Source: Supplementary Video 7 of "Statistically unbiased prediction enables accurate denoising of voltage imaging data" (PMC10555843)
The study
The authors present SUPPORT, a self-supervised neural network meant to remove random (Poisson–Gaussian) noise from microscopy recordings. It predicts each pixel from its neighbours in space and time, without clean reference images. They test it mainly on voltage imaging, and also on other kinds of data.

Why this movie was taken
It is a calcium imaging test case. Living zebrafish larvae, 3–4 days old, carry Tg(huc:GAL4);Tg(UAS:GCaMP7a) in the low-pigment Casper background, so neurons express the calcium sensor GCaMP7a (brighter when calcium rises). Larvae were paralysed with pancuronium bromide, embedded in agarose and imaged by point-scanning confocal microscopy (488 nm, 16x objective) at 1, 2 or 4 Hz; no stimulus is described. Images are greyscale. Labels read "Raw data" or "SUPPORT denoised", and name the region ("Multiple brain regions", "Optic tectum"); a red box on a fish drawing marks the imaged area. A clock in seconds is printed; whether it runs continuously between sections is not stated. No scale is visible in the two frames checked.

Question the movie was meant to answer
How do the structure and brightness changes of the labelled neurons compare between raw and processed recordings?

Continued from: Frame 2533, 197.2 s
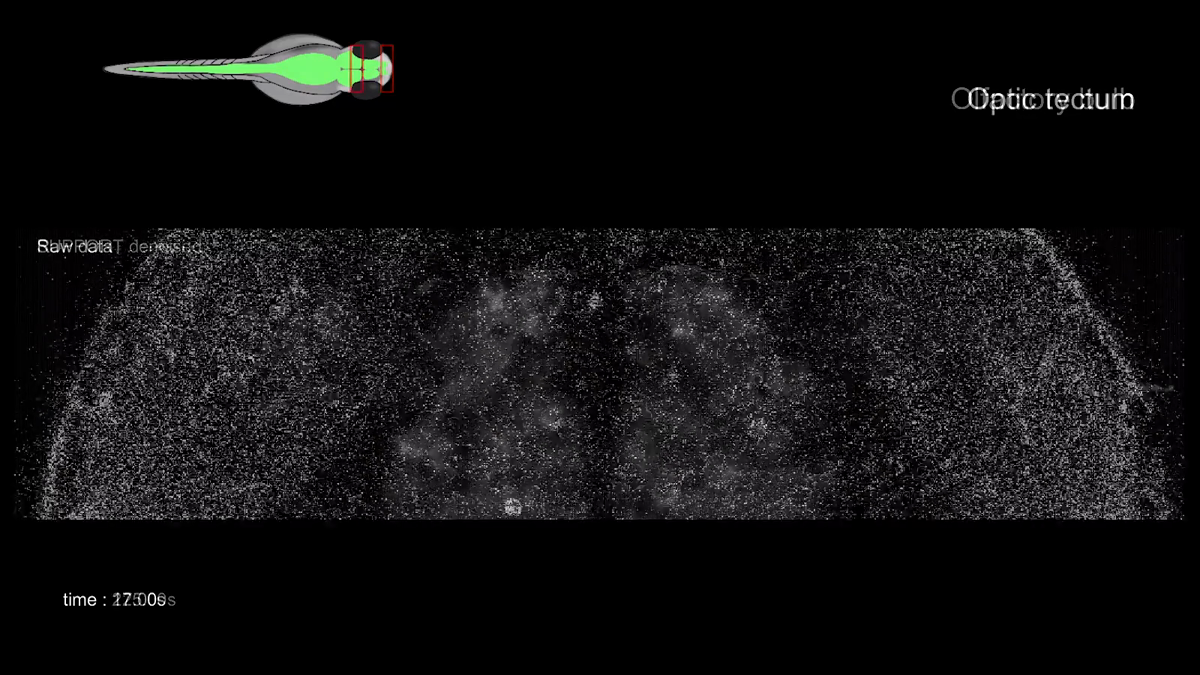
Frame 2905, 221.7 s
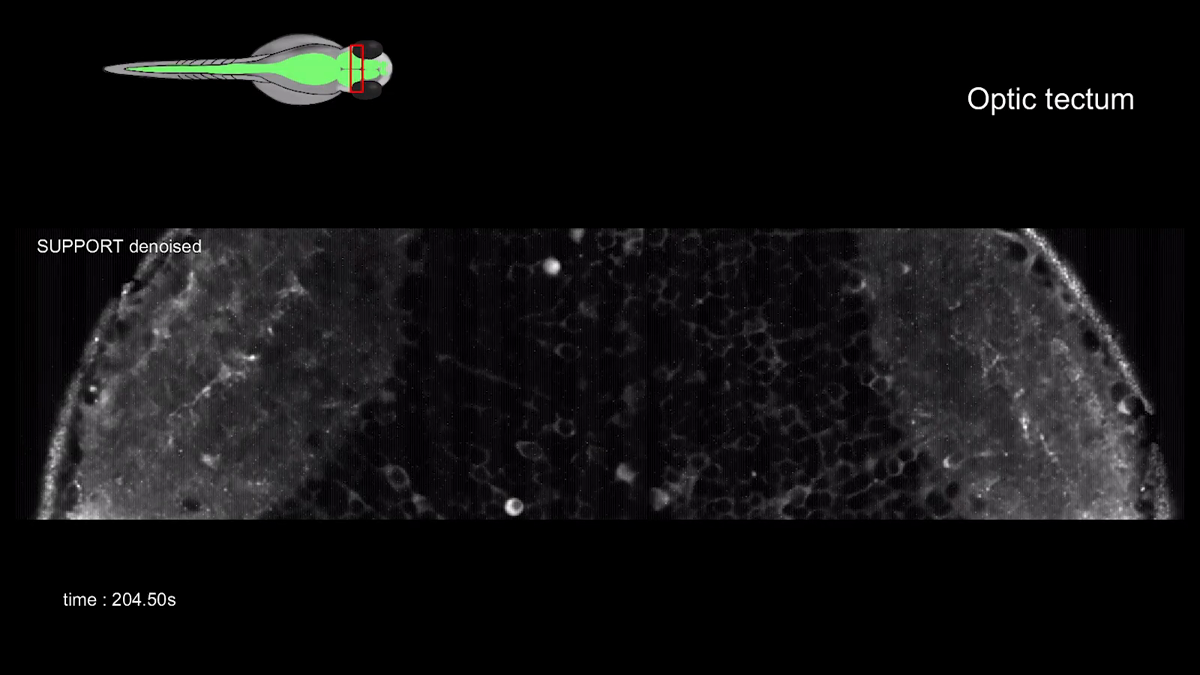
Medial tectal neurons change activity one at a time, while the lateral tissue mostly holds its baseline. A posterior cell near the midline gives the clearest burst: its signal doubles between clock times 194.5 and 197 s, and by 204.5 s it has lost about half. A neuron across the midline rises separately, strongest near 192 s. These fast rises and slower decays fit spontaneous firing with separate drive.

Other cells drift over a minute or more. Near the midline, the forward cell noted earlier fades steadily from 49.5 s until it is barely visible by 200 s, while a neighbour rises from about 130 s to its strongest near 200 s. Across the midline, another early bright cell has faded by about 97 s. This is far slower than sensor clearance, so it could be slowly changing firing or resting calcium; the tissue does not slide sideways, but a slight focal drift could contribute.

A straight process among the cell bodies flares only at about 107–114 s, probably an axon or dendrite filling with calcium. The rounded posterior cell stays bright and looks filled rather than ringed; in other GCaMP work, this often marks very strong expression or poor health.

Smooth lateral neuropil with branched neurites now separates clearly from medial cell-body rings, supporting the earlier layout.

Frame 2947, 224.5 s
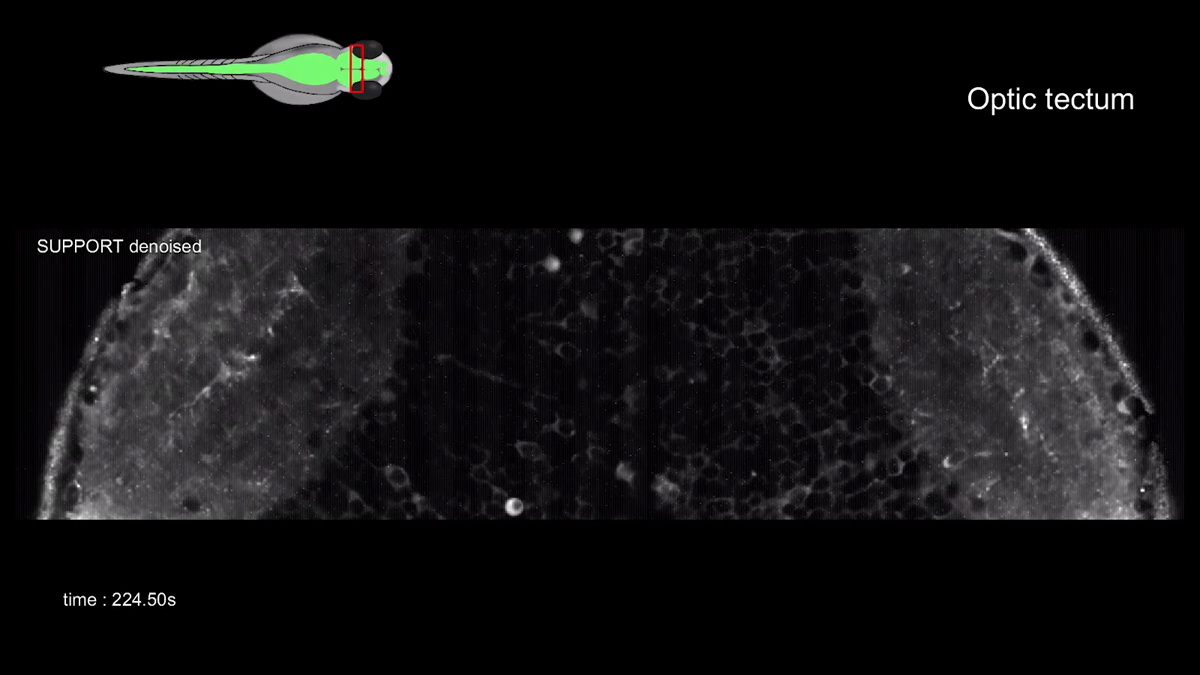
Medial tectal neurons keep changing activity separately while the lateral neuropil holds its baseline. Near the midline, the forward neuron that was bright at clock time 204.5 s loses about a third of its signal by 224.5 s, as its anterior neighbour brightens from about 210 s and stands out by 217 s. A third, small neuron just behind them brightens for only about 5 s around 217 s. The posterior near-midline cell continues its decay from the burst at 197 s, reaching about half its 204.5 s level by 217 s, probably as firing stops and calcium is cleared. This suggests each cell has its own drive, although a slight focal shift could contribute to the slower changes.

The straight process among the cell bodies stays faintly visible, without a second flare like the one near 112 s, so it was clearly active only once in this recording.

In the lateral neuropil, branched and beaded neurites hold their brightness, so no local calcium change is evident there. The filled posterior cell remains unchanged, still favouring strong expression or poor health over bursting.

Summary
In this paralysed larva, neurons fire without any described stimulus. Calcium enters, GCaMP7a brightens, and clearance dims it over seconds. The movie tours separate recordings; region changes are cross-fades. Activity was mostly sparse and local over stable regional anatomy. Hindbrain clusters burst with their neighbours on the same side but not with the other side, and a caudal group fired three times (54.6–57.7 s). Two cerebellar edge neurons burst together five times, then fell within seconds (83.1–85.5 s). A telencephalic shoulder group burst irregularly, with different neighbours leading, and the opposite shoulder often joined (102.5–113.2 s). One habenular lobe recruited many anterior cells (134.6 s), while neurites in both lobes flashed together (134.6–140.9 s). A caudal medullary group fired repeatedly (166.7 s), and a fibre segment flashed twice (166.7–169.4 s). Olfactory bulbs burst independently, one strongly across its anterior part (194.0 s). Tectal neurons near the midline changed separately, some within seconds and some over minutes, while lateral neuropil held its baseline (221.7–224.5 s). Shared input or local excitation probably explains the group bursts; the movie cannot prove it.

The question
Partly. Structure compares well. Single raw frames show regional outlines, dense patches and a few bright spots (30.0, 169.4 s); processed ones resolve rings of cytoplasmic sensor around dark nuclei, neuropil and fine neurites (134.6, 224.5 s). In regions shown both ways, one raw frame matches the processed picture poorly to moderately (correlation 0.4–0.6), but the average of 16–19 raw frames matches it well (0.8–0.9), so most of the resolved anatomy is present in the raw light. Brightness compares less clearly. Large changes appear in raw data too, including a cerebellar neuron's flash, the habenular edge clump and the olfactory anterior band, so these are not purely processing products. Single-cell rises and decays are followed mainly after processing. The movie never shows the same place raw and processed at the same clock time and has no independent activity measure, so amplitude, timing and faint neurite events remain unverified.

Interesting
1. Habenular cell bodies burst mostly on one side, yet posterior neurites of both lobes flash together (134.6–140.9 s; correlation 0.7). Afferents serving both habenulae could drive the neurites, with each lobe's cells filtering them differently. The joint flashes are clear; their source is a guess. Labelling afferents separately from habenular cells, then silencing one source, would test it.

2. The two telencephalic shoulders rise together (102.5–113.2 s; correlation 0.6, no measurable delay), whereas the two olfactory bulbs do not (194.0 s; about zero). Commissural links or common input may reach one region and not the other. Confidence is moderate from one recording each. Longer recordings in several larvae, then one-sided optogenetic silencing, would separate coupling from coincidence.

3. Rounded tectal cells near the midline look filled, whereas their neighbours are rings, and some drift in brightness over minutes (221.7–224.5 s). Sensor may have entered the nucleus through overexpression or poor health, or focus may have drifted, so this brightness may not report normal firing. The appearance is clear and its cause uncertain. A nuclear marker, a cell-death dye and a calcium-insensitive reference would test this.

